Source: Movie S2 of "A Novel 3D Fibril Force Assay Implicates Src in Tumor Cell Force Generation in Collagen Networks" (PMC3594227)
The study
The authors develop an assay for the forces that tumour cells exert in a fibrillar collagen network, and use it to compare human breast cancer cells (MDA-MB-231) stably expressing GFP-tagged wild-type Src, a tyrosine kinase, or GFP-tagged constitutively active Src. They measure force, migration and membrane protrusions.

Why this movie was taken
It is part of the basic description of the cell lines, made on a flat surface at higher resolution than the force assay allows. It shows a living MDA-MB-231 cell of clone C1G1, which expresses constitutively active Src (mutation Y527F) fused to GFP, after overnight culture on glass. There is a single panel in greyscale; brightness is the GFP signal and so reports where the tagged Src is. Imaging is widefield epifluorescence (60x, 1.4 N.A. objective), so light from the whole thickness of the cell contributes. Frames are about 10 s apart for about 33 min; the printed clock reads minutes:seconds. Scale bar 20 µm.

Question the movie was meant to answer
Where is the tagged active Src in a living cell on glass, and how do its distribution and the cell's outline behave over time?

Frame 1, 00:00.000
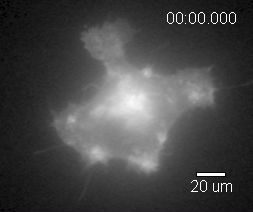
This spread breast cancer cell carries a Src kinase that cannot be switched off in the normal way. Src is normally held closed when its phosphorylated tail tyrosine (Y527) binds its own SH2 domain; the Y527F mutation removes that lock, leaving the SH2 and SH3 domains free to bind partners. Src also has a fatty-acid anchor for membranes. In other cells, active Src cycles between perinuclear endosomes and the plasma membrane and gathers at focal adhesions, podosomes and invadopodia, where its phosphorylation of adhesion and actin regulators speeds their turnover. The movie asks where this pool sits and whether it moves with the edge.

At the start the cell is multipolar, with several lobes separated by concave edges, as expected when tension is held between separate anchorage sites. Src-GFP is strongest in the cell centre, probably a juxtanuclear endosomal pool, though cell thickness adds to the widefield signal there. The dimmer area beside it may be the nucleus. Smaller Src-rich patches lie near the tips of most lobes, candidate adhesion or podosome-like clusters, but membrane folds could look similar. One broad, thin protrusion has a dimmer, mottled signal. Fine membrane threads reach beyond the body, probably retraction fibres or filopodia; one frame cannot show which edges are advancing.

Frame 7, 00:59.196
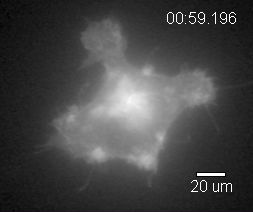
The cell remodels its thin margins within a minute while its main Src pools stay in place. The thin sheet beside the upper lobe disappears within about 30 s, leaving a rounder tip. This is faster than a spread lobe usually detaches, so it was probably a weakly attached lamella or ruffle folding back. By the end, a small flap opens at the base of the upper lobe on its outer side, and a faint new veil spreads around the base of the thread at the lower-left edge, probably by local actin polymerisation. Protrusion and withdrawal thus run side by side, with no single front.

Slender threads also appear below the right lobe and the lower-right corner. The body edge barely retreated there, so these are more likely filopodia, or threads swinging into focus, than newly exposed retraction fibres.

The central Src-GFP and the edge patches keep their positions, which argues against brief ruffles and favours anchored structures, though it does not identify them. The clusters in the left and right lobes and the spot between the upper and right lobes each lose roughly a fifth of their contrast, and the right one becomes a mottle. Fine detail softens across the whole cell at the same time, so slight defocus probably contributes alongside any dispersal or refolding.

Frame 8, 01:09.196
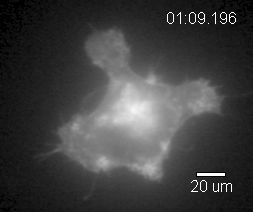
The cell has not migrated. The body, its Src patches and the persistent thread below it all shift together by about 7 µm in 10 s, far too fast for crawling and without deformation, so the stage moved and the focus evidently sharpened too. Once that is set aside, the multipolar outline and the Src-GFP pools are nearly unchanged, as expected if the adhesions are holding.

The sharper view resolves several edge patches into small clustered puncta. That fits groups of adhesions or podosome-like structures better than one smooth fold, but fine ruffles remain possible. Puncta also flank the central pool, perhaps endosomes.

The faint flap at the base of the upper lobe and the slender threads below the right lobe and lower-right corner are no longer visible, through withdrawal or defocus. The site of the new veil now shows distinct threads and the right lobe's cluster is speckled again, which supports slight defocus as part of the earlier softening and leaves the veil itself uncertain.

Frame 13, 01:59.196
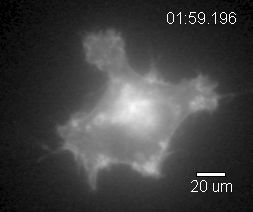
The cell has built a new protrusion at its lower-left edge without moving its main Src pools. For the first 20 s this edge barely changes. It then bulges at the base of the persistent thread and, over about 30 s, lengthens into a tapered spike roughly 13 µm beyond the old margin. Actin polymerisation probably contributes, but this is fast for polymerisation alone. Membrane and cytoplasm may be flowing along the existing thread, or a sheet too faint to see may be folding into it. The margin on its outer flank draws inward into a concave arc, suggesting tension or retraction alongside extension.

The Src patch at the spike's base stays put and becomes less compact. The spike carries only moderate signal, so Src is present but not concentrated at its tip.

Small spikes now roughen the upper and right lobe edges, though focus may help reveal them. Beside the central pool, one Src spot resolves into a small ring, perhaps a swollen endosome or macropinosome, or a podosome-like rosette.

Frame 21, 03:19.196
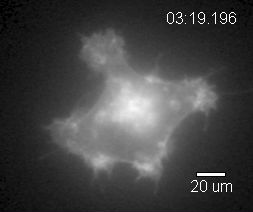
The cell takes back its new lower-left spike and extends a thin margin elsewhere, again without moving its main Src pools. At first the spike shows paired bright edges, which supports a folded sheet or tube. From about 02:09 to 02:49 it narrows to a thread and largely disappears, leaving short spikes, so the protrusion was transient and probably poorly anchored. Losing most of its length in about 40 s is fast for actin retrograde flow alone; membrane tension probably helped draw it in. The concave flank beside it fills out to a nearly straight edge. The Src patch at its base persists and becomes compact again, so patch and spike are separable.

The upper lobe gathers Src-GFP on its outer flank, next to its stalk. A bright line edges the margin there by 02:09, as a membrane fold would, and then breaks up into a mottled cluster that is still present at 03:19, so adhesions or podosome-like structures may lie under it.

From 02:49, the left lobe advances by about 6 µm as a dim sheet, probably actin-driven, while its Src spot stays behind. Fine processes also multiply around the right lobe, whose puncta rearrange. The ring beside the central pool blurs, perhaps through a small focus shift.

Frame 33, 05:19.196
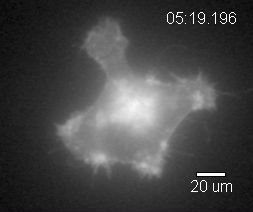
The cell redirects its protrusive activity to the upper lobe and withdraws the left one, while its central Src pool stays put. The upper lobe first swells sideways toward the left lobe, peaking near 04:19. It then pulls that bulge back and pushes its outer end about 8 µm further out in roughly 40 s, probably by actin polymerisation in a thin lamella. Its inner flank straightens and its stalk lengthens, consistent with tension along the lobe.

The Src cluster on this flank stretches into a line along the margin by 04:39 and is largely gone by 05:19. Active Src promotes adhesion turnover in other cells, so this could be adhesion or podosome disassembly, but a membrane fold flattening out would look similar.

The left lobe loses the sheet it had just extended, mostly between 03:59 and 04:19, and its Src signal becomes more compact near the tip. Threads below the lower patches lengthen and shorten, yet both patches persist, so the upper lobe's loss is local.

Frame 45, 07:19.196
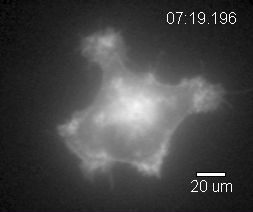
The cell pulls its upper lobe back and re-concentrates Src-GFP at the lobe's end, reversing the earlier advance. At 05:19 this lobe is smooth and evenly dim, like a flat lamella. Short folds and spikes appear at its tip by 05:39, a mottled band builds from 05:59 to 06:19, and the tip then gathers into a compact patch about 7 µm further back. This gradual withdrawal is consistent with ruffling and actin-driven rearward flow, though new adhesion or podosome-like clusters could also form. Src brightens as the sheet shortens, having faded as it spread, so membrane folding and thickness now look likelier contributors to the earlier loss than adhesion disassembly alone.

The margin between the upper and right lobes curves inward beside a small, persistent Src-rich peak, suggesting contraction between anchorage points. The right lobe extends about 6 µm outward as its cluster spreads into mottle, and the lower-left patch also loosens while a faint fan spreads below it. The central pool stays put.

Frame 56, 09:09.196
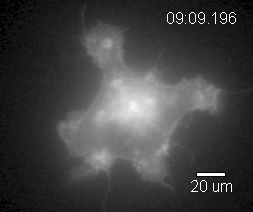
The cell spreads several lobes at once, and Src-GFP mostly disperses where they flatten. The lower-right corner first puts out short spikes from its Src-rich edge, with the clearest set at 07:59. By 08:49 a thin lamella has filled in around it, probably by branched actin growth, advancing the outer margin by about 5 µm. Its bright puncta have largely faded by 09:09. The left lobe's patch likewise loosens into fine mottle as a dim sheet widens its flank, and the upper lobe's shrinks to a small focus. This repeats the earlier pairing of spreading with Src dispersal, and unfolding membrane and adhesion turnover remain hard to separate. The lower-left patch is the exception: it re-compacts by 07:59 and stays compact while a faint veil spreads beside it.

Long threads now extend from the upper lobe, from the small peak beside it, and below the lower-left patch. No edge has retreated to leave them, which favours filopodia, but the upper one lengthens by roughly 10 µm in 20 s, so it may partly be swinging into focus. The central pool stays put.

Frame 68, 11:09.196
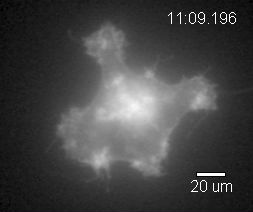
The cell folds back the thin sheets it had just spread, and Src-GFP re-concentrates where they withdraw. The lower-right lamella loses its smooth margin within 20 s, and bright folds and puncta reappear along an edge that settles a few µm further back. The faint veil beside the lower-left patch is drawn in between 09:29 and 10:09; the patch first stretches toward it, then becomes compact and brighter, and by 11:09 is star-shaped with short spikes below. Rearward actin flow and membrane tension probably drive this. The gain in signal as membrane gathers favours folding and thickness as contributors, but the patch's fixed position still allows an anchored adhesion or podosome-like cluster underneath.

The lobes are not synchronised. From 09:39 the upper lobe opens a dim flap on its inner side, which reaches about 12 µm by 10:09 and collapses in the next 10 s; only then does its Src focus break into ruffle-like folds. The right lobe gathers a bright outer rim at 09:29, which condenses into a patch from 10:09. The left lobe sharpens to a spiky point by 10:09, then rounds into a broad mottled edge. The upper lobe's long thread is lost by 09:49, through withdrawal or defocus. The central pool stays put.

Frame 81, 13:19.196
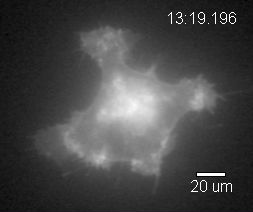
The cell makes three attempts at a left-lobe protrusion, and in the last of them much of its Src-GFP stays behind the advancing sheet. A faint veil with rib-like spikes, probably actin bundles, fans out low on the lobe by 11:49 and is gone by 12:09. A second, about 10 µm wide, opens just above it by 12:19 and folds back by 12:39, while a Src-rich band gathers along the body margin. A third dim sheet then advances by about 13 µm in 30 s, which is fast for polymerisation alone, so unfolding membrane probably contributes. By 13:19 it reaches about 20 µm beyond a sharp, punctate Src rim. This rim weakens the simple pairing of spreading with Src dispersal: it could mark adhesions or podosome-like clusters at the sheet's base, or simply a thickness step.

The small peak between the upper and right lobes loses its Src spot and sharpens into a spike between smoothly concave edges, so its shape does not need that cluster. The lower-right corner puts out a spike roughly 14 µm long, and the upper lobe broadens. The lower-left and right-lobe patches and the central pool persist.

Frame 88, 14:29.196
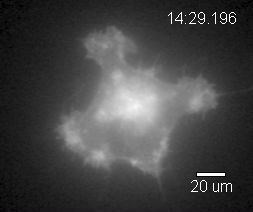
The cell abandons its large left-lobe sheet and gathers Src-rich membrane at its base. The sheet narrows first: by 13:39 it is a faint tongue reaching slightly further out, while short spikes and folds build beside the rim. It then collapses to a short fan by 13:49 and is gone by 13:59. Losing nearly 20 µm in about 10 s is much too fast for actin retrograde flow alone, measured at 0.5-7 µm/min in lamellipodia of other cells [PMC2535565], so weak attachment and recoil, or lifting out of focus, is likely. The Src rim survives and widens outward by about 4 µm into a bright, spiky fringe that condenses by 14:29. It was therefore not simply a thickness step at the sheet's base; folded membrane probably adds signal over a more stable structure, perhaps adhesions.

Activity meanwhile shifts to the upper lobe, which opens a thin flap on its inner flank, clear from 13:59 and broadest around 14:19, probably actin-driven. Several spikes replace the single sharp peak between the upper and right lobes. The lower-right corner draws in along its lower margin, and the right-lobe cluster loosens, though softer focus contributes. The lower-left patch and central pool hold position.

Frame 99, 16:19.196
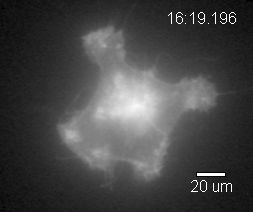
The cell transfers the upper lobe's protrusion from its flank to its end, then takes that back too. By 14:49 the flap on the inner flank has folded into a Src-brighter band, and the tip pushes out about 9 µm into a point, probably by actin polymerisation. The extension frays into spikes by 15:39 and withdraws to a rounded margin by 15:59, which then turns angular and ruffled. A small Src spot inside the lobe survives all this from 14:49, so it is more likely an adhesion, podosome-like structure or vesicle than an edge fold.

The left lobe's spiky fringe contracts into a compact patch by about 15:19 and the margin below it smooths, supporting folded membrane over a more stable core. The lower-right spike is gone by 15:09, and the same corner then spreads a soft veil, about 9 µm wide by 15:59, most of which has gone by 16:19. The right-lobe and lower-left clusters loosen while the left patch brightens, so defocus alone does not explain it; the right one does so without obvious spreading, so Src dispersal does not require lobe advance.

Curved threads near the right lobe and below the lower-left patch are probably slack, unlike taut retraction fibres. The central pool stays put.

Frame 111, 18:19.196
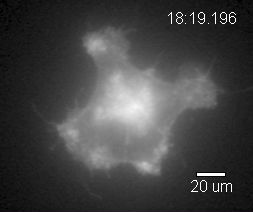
The cell repeats its thin extension and withdrawal at the lower-right corner straight away, reaching further and taking about a minute. A faint veil grows from 16:29, reaches roughly 13 µm beyond the corner by 16:39, narrows to a tongue by 16:59 and is gone by 17:19, probably because actin growth or unfolding membrane outran adhesion. The Src-GFP band at its base becomes brighter and more compact as the veil disappears and stays so to 18:19. Gathered membrane probably contributes, but persistence for a minute afterwards also allows a more stable adhesion or podosome-like structure.

The upper lobe divides its behaviour: Src-GFP concentrates on its outer flank from 17:19, while the inner side puts out spikes and broadens as a dim sheet. Src enrichment and protrusion can thus occupy different sides of one lobe. The right lobe's cluster fades into mottle, with a dim sheet about 8 µm wide along its upper side by 18:19. The left patch also loosens, and a thread roughly 20 µm long appears from its tip, perhaps a filopodium. The central pool stays put.

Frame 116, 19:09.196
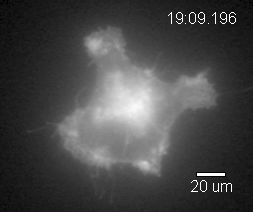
The cell folds back the dim sheet it had just spread along the right lobe's upper side, and Src-GFP gathers where it withdraws. The sheet is still broad at 18:29, becomes spiky by 18:39 and is mostly gone by 18:49, leaving a concave edge next to a pointed outer corner. Losing about 8 µm in roughly 20 s is fast for actin retrograde flow alone, so the sheet was probably weakly attached and membrane tension helped, with the corner still anchored. The margin then brightens into a Src-rich rim by 18:59 while the rest of the lobe stays evenly dim, which favours folded membrane over rebuilding of the earlier cluster.

The upper lobe does the same more mildly: its inner side narrows and smooths by 18:39, then ruffles with small Src-rich folds, while its outer-flank patch persists. The left tip's long thread fades by 18:29; the one seen at 19:09 points in a different direction, so it is either a new filopodium or one free to swing.

A thin Src-GFP line about 10 µm long now stands out across the dimmer area beside the central pool and does not move. If that area is the nucleus, the line could be a nuclear groove, a membrane tubule or a fold of the cell surface above it. The central pool stays put.

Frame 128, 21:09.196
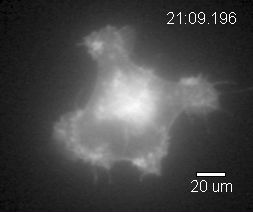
The cell rearranges Src-GFP along its left margin, then spreads a thin sheet past it. The left tip loses its long thread and turns blunt by 19:49, and by 20:09 the signal forms an arc of puncta running from this lobe to the lower-left patch. By 20:49 a dim sheet, probably actin-driven, lies outside the arc. By 21:09 its edge is about 4 µm beyond the 19:09 margin and already mottled, as if folding. The arc stays behind, like the earlier punctate rim, which fits adhesions or podosome-like clusters under a mobile edge, although this resolution cannot identify them.

The right lobe's upper rim condenses into a compact bar by 20:09 and keeps it for a minute, longer than a simple fold would be expected to last; a cluster may have re-formed there. Its sharp corner blunts, then sends out a thread roughly 15 µm long by 21:09. The upper lobe opens a faint flap on its inner side while its outer Src patch persists, again separating protrusion from enrichment.

The central pool keeps its brightest point but spreads by about 3 µm toward the upper lobe, mostly by 20:39, while the share of the cell's Src-GFP in this region hardly changes. Juxtanuclear membranes probably shift or spread out, though a change in cell thickness could look similar.

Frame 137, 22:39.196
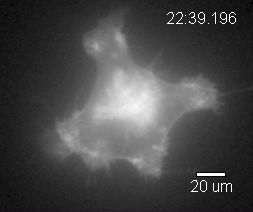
The cell folds back its left sheet, then immediately throws out another beside it, much as before. By 21:39 the sheet has gathered into a looped, Src-rich margin, and the upper half of the punctate arc behind it is lost into this mottle. That part of the arc was therefore less stable than I suggested, and probably included folded membrane. By 21:59 a faint veil emerges lower on the same lobe, widening to roughly 15 µm by 22:19, probably through actin growth plus unfolding membrane. It is ragged by 22:39 while the Src-rich rim stays behind.

The upper lobe ruffles its inner flap by 21:39, then extends it past the tip, about 10 µm beyond the old end by 22:39. A second Src patch gathers on the inner flank, at the base of this extension, while the outer patch persists; new adhesions or a fold could explain it.

The right lobe's bar loosens into mottle. A thread roughly 12 µm long grows from the small peak, probably a filopodium. The central pool stays put.

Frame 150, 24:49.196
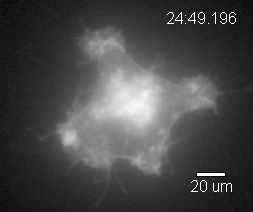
The cell takes back two thin protrusions and gathers their Src-GFP into denser caps. The upper lobe's extension shortens by about 9 µm within 20 s, too fast for typical actin retrograde flow alone, so weak attachment and membrane tension probably contribute. Faint curved ridges then cross the lobe, resembling ruffles, and a Src-rich rim links its two flank patches. By 24:09 both patches have merged into a mottled, spiky cap above an evenly dim stalk, so the long-lived outer patch was less stable than it looked.

The left veil folds by 22:59, spreads again by 23:19, narrows to a pointed flap by 23:39 and is lost by 24:09. Src-GFP condenses there into a compact, very bright patch that persists to 24:49. Gathered membrane probably contributes; a podosome-like cluster is possible.

Threads multiply late. One below the lower-left patch lengthens progressively to nearly 30 µm without edge retreat, favouring a filopodium, though focus may help reveal it. The central pool stays put.

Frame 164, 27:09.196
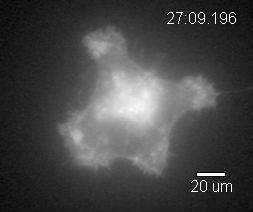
The cell carries the left lobe's bright Src patch inward while it spreads a ragged margin outside it. Over 140 s this patch moves about 5-6 µm toward the cell centre, at a fairly even 2-2.5 µm/min, and becomes dimmer relative to the new mottle around it. The central pool and the notch between the lower patches hold position, so the cell as a whole has not shifted. Unlike the rapid sheet collapses, this pace fits rearward actin flow carrying folded membrane or a loosely coupled cluster. A sliding adhesion is possible, but a fixed one is now unlikely.

Beyond the patch, spikes and mottle broaden the left edge by 25:59, and by 27:09 the margin toward the lower-left patch has filled outward by several µm, probably through renewed actin growth.

The upper lobe's cap becomes lopsided again, with Src-GFP concentrated on its outer flank. The right lobe loses its sharp lower spike, yet its long outer thread persists. The threads below the lower-left patch fade, through withdrawal or defocus.

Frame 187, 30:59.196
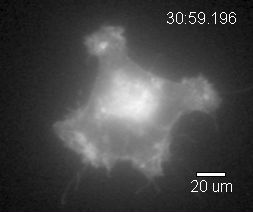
The cell slows the inward drift of its left Src patch and gathers a second patch beside it. The first patch moves only about 3 µm over nearly four minutes, under 1 µm/min against 2-2.5 µm/min before, so its rearward flow has weakened or it has become better coupled to something anchored. By 27:49 the nearby lower-left margin has drawn in and straightened, and its mottle has condensed into the second patch, which then stays roughly in place. By 30:59 the first patch dims and the two form a band along this edge, while the left tip pushes about 4 µm outward as a dim sheet, probably actin-driven.

The upper lobe spreads a faint fringe at 30:19, then folds it back; its outer-flank Src signal ends as a compact spot, possibly an adhesion or podosome-like structure.

Threads up to nearly 30 µm long reappear below the lower-left patch. Their return supports defocus or swinging as part of their earlier fading, although regrowth is possible. The central pool stays put.

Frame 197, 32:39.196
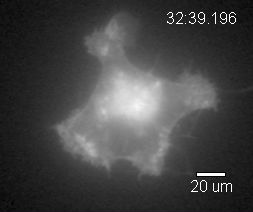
The cell pushes its upper lobe outward again while the lobe's compact Src spot stays behind. By 31:49 the tip has advanced about 10 µm as a dim point, probably through actin growth. It frays into spikes by 32:09, curls into a looped fold by 32:19 and opens a soft veil on its inner side by 32:39. The spot hardly moves while the tip advances, then shifts inward by about 3 µm as it dims to little more than half its contrast. It is therefore not carried outward by the protruding membrane, but it need not be firmly fixed either; a loosening adhesion or podosome-like structure would fit.

The left tip sends out a tapered spike roughly 13 µm long by 32:19 and loses it by 32:39, while the band of two patches holds position. The right lobe's Src focus disperses into mottle, whereas Src-GFP at the lower-right corner gathers into a narrow punctate row along the side facing the right lobe. The long thread below the lower-left patch curls by 31:29, so it was slack and not a taut retraction fibre, and is no longer visible by 32:09.

The central pool stays put, so these local cycles still produce no net migration.

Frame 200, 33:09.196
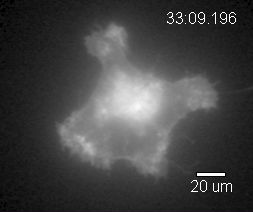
The cell folds back the upper lobe's veil and gathers Src-GFP where it withdraws, closing the movie with the cycle it has repeated throughout. The veil shrinks at 32:49, breaks into streaks and short spikes by 32:59, and by 33:09 forms a compact, Src-rich cap and rim on the inner flank, with the tip about 8 µm further back. Membrane tension and rearward actin flow probably combine, and folded membrane probably contributes to the brighter signal. The lobe's compact spot stays in place but fades into mottle, so if it is an adhesion or podosome-like structure it may be disassembling; slight defocus could also explain this.

The right lobe's spiky upper margin smooths, and the punctate row at the lower-right corner loosens. The left band of two patches and the central pool hold position. Over 33 minutes, active Src-GFP thus keeps a lasting central pool, whose brightest part has stayed in place while its outline spread a few µm toward the upper lobe, with changeable peripheral clusters around it, and the edges cycle without net migration. Without a wild-type comparison here, this movie cannot attribute that restlessness to Src activity.

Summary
This breast cancer cell holds a multipolar shape while its thin margins repeatedly extend and collapse. Src-GFP is strongest in a central pool, probably juxtanuclear endosomes plus cell thickness. Its brightest point stays in place from start to end and this region's share of the cell's signal hardly changes, but its outline spreads about 3 µm toward the upper lobe, mostly between 19:09 and 20:39. Smaller clusters sit near the lobe tips, above what may be adhesions or podosome-like structures. Dim sheets and spikes, probably actin-driven, advance past them, then fold back, often leaving brighter Src-rich rims. Examples are the lower-left spike (about 01:20-02:49), the upper lobe's advance and withdrawal (04:19-07:19), the third and largest left sheet (12:49-13:59), two lower-right veils (15:49-17:19), and the upper lobe's extension and collapse (21:49-22:59). The lobes cycle out of step, and the body does not migrate; the jump at 01:09 was a stage shift. Concave edges between lobes persist, consistent with tension between anchorage sites. Peripheral clusters disperse, merge or drift, as when the left patch moves inward between 24:49 and 27:09.

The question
The movie answers this partly. It clearly shows a lasting central Src-GFP pool, changeable clusters near lobe tips, and moderate or dim signal in spreading sheets (00:00, 05:19, 14:29, 22:39, 33:09). The outline is restless locally but keeps its overall plan. It does not show which structures hold the Src: without adhesion, actin, endosome or membrane markers, widefield brightness mixes concentration with thickness and folding, and some thin threads may enter or leave focus. In another active-Src clone filmed on glass in the same study, Src-GFP forms bright, often streak-like structures at lobe tips, as expected of focal adhesions, and most keep their place for 20 min; here only about a third to two fifths of the bright peripheral signal is in the same place after 10 min. Podosome rosettes in Src-Y527F-transformed fibroblasts last hours [PMC5765046], so clusters that come and go in minutes are unlikely to be mature rosettes. Tagged Src is not a readout of kinase activity. This is one cell without a matched wild-type comparison, so the behaviour cannot be attributed to Y527F.

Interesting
First, Src-GFP often brightens as sheets withdraw (05:39-07:19, 18:49-18:59). This could be gathered membrane rather than Src recruitment. I am moderately confident; ratio imaging against a membrane-targeted red protein, with TIRF, would test it.

Second, withdrawal has two tempos: nearly 20 µm is lost in about 10 s (13:39-13:49), but the left patch drifts at about 2.5 µm/min, then about 0.7 (24:49-30:59). Retrograde flow elsewhere runs at 0.5-7 µm/min in lamellipodia and 0.05-2.5 in lamella [PMC2535565], so it could explain the drift but not the collapse, which suggests unanchored recoil. I am moderately confident of the difference, less of the mechanism, as defocus may exaggerate the fast losses. Actin and paxillin kymographs under focus lock, with myosin or Arp2/3 inhibition, would help.

Third, the lobes cycle independently without one becoming dominant, perhaps because anchorage and tension stop a single front forming. This is speculative, and the steadier tips of the other clone show that such restlessness does not follow from active Src alone. Edge-velocity correlations, laser release of one lobe and matched wild-type Src cells would test it.

